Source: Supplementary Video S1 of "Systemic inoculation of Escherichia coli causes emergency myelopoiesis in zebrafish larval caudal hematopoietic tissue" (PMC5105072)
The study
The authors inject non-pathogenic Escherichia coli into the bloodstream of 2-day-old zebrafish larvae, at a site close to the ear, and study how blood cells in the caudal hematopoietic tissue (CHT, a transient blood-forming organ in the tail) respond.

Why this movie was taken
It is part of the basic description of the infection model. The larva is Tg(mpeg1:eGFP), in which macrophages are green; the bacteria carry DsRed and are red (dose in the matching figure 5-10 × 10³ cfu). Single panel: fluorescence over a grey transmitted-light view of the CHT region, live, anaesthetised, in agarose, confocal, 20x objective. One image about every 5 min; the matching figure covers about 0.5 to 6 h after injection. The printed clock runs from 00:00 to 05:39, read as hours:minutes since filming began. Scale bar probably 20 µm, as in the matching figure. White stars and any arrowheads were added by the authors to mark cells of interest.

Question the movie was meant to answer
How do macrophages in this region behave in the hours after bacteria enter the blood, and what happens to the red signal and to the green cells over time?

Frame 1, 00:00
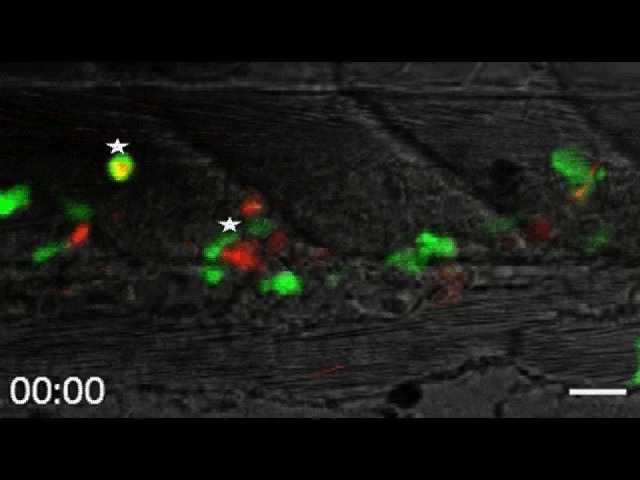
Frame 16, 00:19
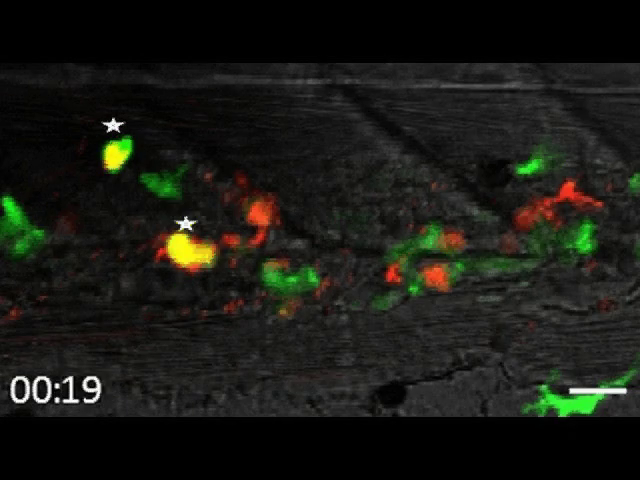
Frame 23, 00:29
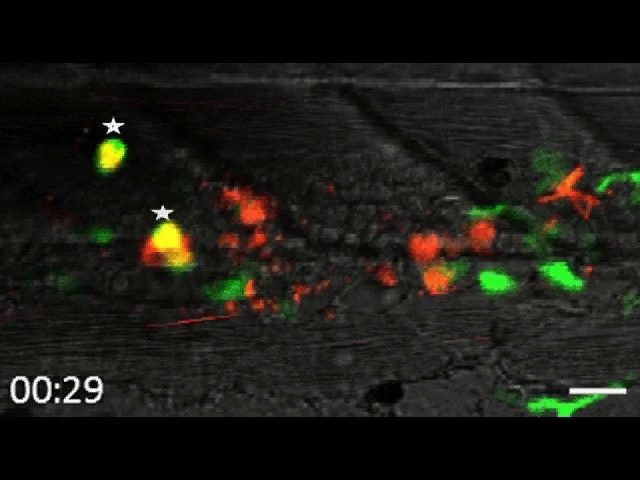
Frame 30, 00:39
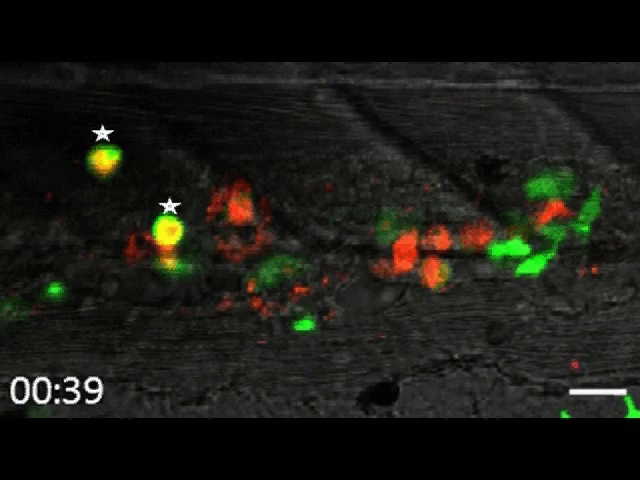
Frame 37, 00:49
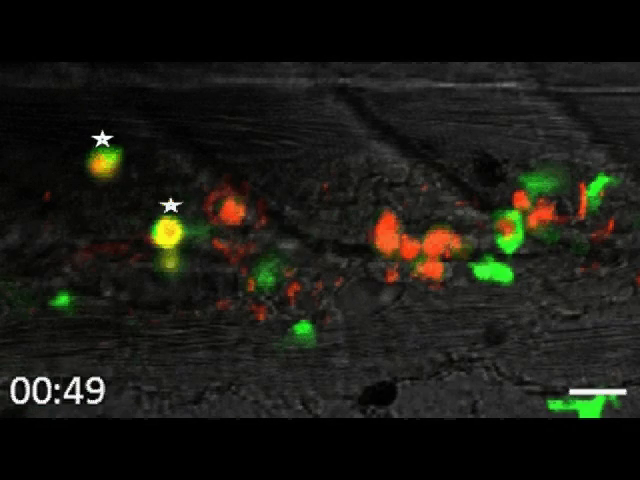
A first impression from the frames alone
Some apparently eGFP-negative carriers may be macrophages whose eGFP has been swamped or lost. Seen: a dim DsRed patch under a macrophage at 00:00 overlaps eGFP at 00:04-00:14. At nearly the same place it becomes a mainly DsRed sphere with a patchy, weak eGFP edge from 00:19 to 00:59. Neighbouring spheres at 00:54-01:14 have a similar weak eGFP mottle. Inference: part of the bare-carrier population could be overfilled or dying macrophages that leaked or switched off eGFP, not neutrophils or endothelium. Bare bodies would then be an end state of macrophages, and failed contacts would be macrophages meeting spent macrophages. Alternatives are a neutrophil that took the cargo, a macrophage moving off a different carrier, or macrophage material eaten by another phagocyte.

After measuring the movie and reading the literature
Red-filled cells: dim green masked, not shown lost
One red, bacteria-filled body in the fish tail carries a faint green signal from the start that is masked in the merged picture as red builds up; none of the 9 followed red bodies that began bright green (among 30 followed) ended without green, although the authors already read such red bodies as dying macrophages.

No lineage mark, death dye, z-stack or double reporter is available, so what any red body is, and whether it is dead, is untested. What can be tested is whether green is lost.

The named body lies just below a saturated macrophage and is separate from it at 0:04-0:14. S1's display puts 12-15% of red into green; S2's does not. After correction, its green averages 29 units over 15 time points with no significant trend (rho -0.24, p=0.40), while red rises threefold (rho 0.80). A fall from 35 to 23 is not excluded. "Swamped" therefore fits the merged colour of this 1 body; "lost" is not shown. Whether the weak green is its own is inference.

I then tracked all solid red bodies without selection. Of 30 S1 tracks of at least 5 images, 9 began bright and 0 of those ended bare; 8 were bare at both ends. Four went dim to bare, which counts against me. One (391,236) falls from 31 to about 0 in 10 minutes; a dim cell overlapped it, but real loss is possible. Its dim readings were missing from my first bare control, which was thus selected. One is the named body itself passing to a remnant at 1:29. Tracking misses loss during fast movement, between images, or before tracking starts.

Other measurements against me: the left starred cell keeps eGFP to 5:39 but at about half, with red halving too, while field green is mostly stable. This is "weakened GFP" as the authors say. At 0:14-0:24 a bright cell vanishes beside a red body; green cells appear to its right, so departure is more likely, but lysis is possible.

The first arrowheaded body is bare from 1:14 until engulfment, when the same disc jumps from -4 to 147; the second has only a faint rim on appearing. Their macrophage past is not visible. Neutrophils are a sufficient alternative for some: many red bodies in S2 are lyz:eGFP-bright, but 19 of 37 S2 tracks are bare. About 4% of runx1+ cells also take up bacteria.

The source paper already states the interpretation, citing this movie, and supports macrophage death by TUNEL and a halved count at 6 hpi. Reporter attenuation in infected mpeg1 macrophages is published for M. marinum. The idea is therefore plausible and in print; what is left is a caution: in this one movie, a bright-green to bare change was not seen in any of 9 trackable bright bodies.

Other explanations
Macrophage death with eGFP loss (authors' reading), for bare bodies: about 40%. For: 21% TUNEL+ against 3%, and 13.1 against 25.5 GFP+ macrophages at 6 hpi; 4 of 30 dim-to-bare tracks; halved eGFP in the left starred cell; the 0:14-0:24 event, where local green goes 105, 23, 2. Against: 0 of 9 bright starters end bare; first arrowheaded body bare from 1:14 to contact (-11 to +4; two bare bodies lie close at 1:39-1:49, so its identity may swap between them, both green-free); second has only a faint rim at 3:24 and no traceable past.
Neutrophil carrier: about 40%. For: 44-63% of red-body detections in S2 are bright lyz:eGFP. Against: no double label; 19 of 37 S2 tracks are bare at both ends, so lyz cells do not account for all.
Other carrier, for example HSPC: about 10%. About 4% of runx1-GFP+ cells carry bacteria at 6 hpi.
Macrophage moving off a different carrier, for the 0:14-0:24 event: about 60%. For: green spreads right and compact green cells follow. Against: local green falls 176 to 111 before rising to 195; lysis not excluded.
Crosstalk alone: explains orange tint of bare bodies, not the named body's excess. Macrophage debris on another phagocyte, for the named body: about 15%.

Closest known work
PMC5105072 (opened; source) is nearest: same claim and movie; what is left is only the per-body measurement.
PMC4596833 (opened in passages): mpeg1 reporter fades in infected, mostly intact macrophages with M. marinum, often to undetectable, and mpeg1 downregulation with S. typhimurium is cited. Same: infected macrophages become reporter-dim. Differs: days, virulent pathogen, promoter downregulation.
PMC4509513 and PMC3019512 (not opened, abstracts): macrophages re-phagocytose dead infected macrophages in mycobacterial infection.
PMC12830592 (opened, passages returned were only references; abstract): zebrafish macrophage death with Salmonella.

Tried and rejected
Backward tracking of bare bodies before about 0:24 lost identity. Linking the named body to bodies at 1:54 and 2:34: rejected, whole images separate them. Green budget for lysis against departure: inconclusive. Percentages of dim bodies in a check (S1 30 and 46%, S2 5 and 0% in the first two half-hours) count detections, not cells, so the named body is counted repeatedly, and gain and larva differ; no longer used as evidence. Comparing S1 and S2 fractions to prove a third carrier: not decisive.

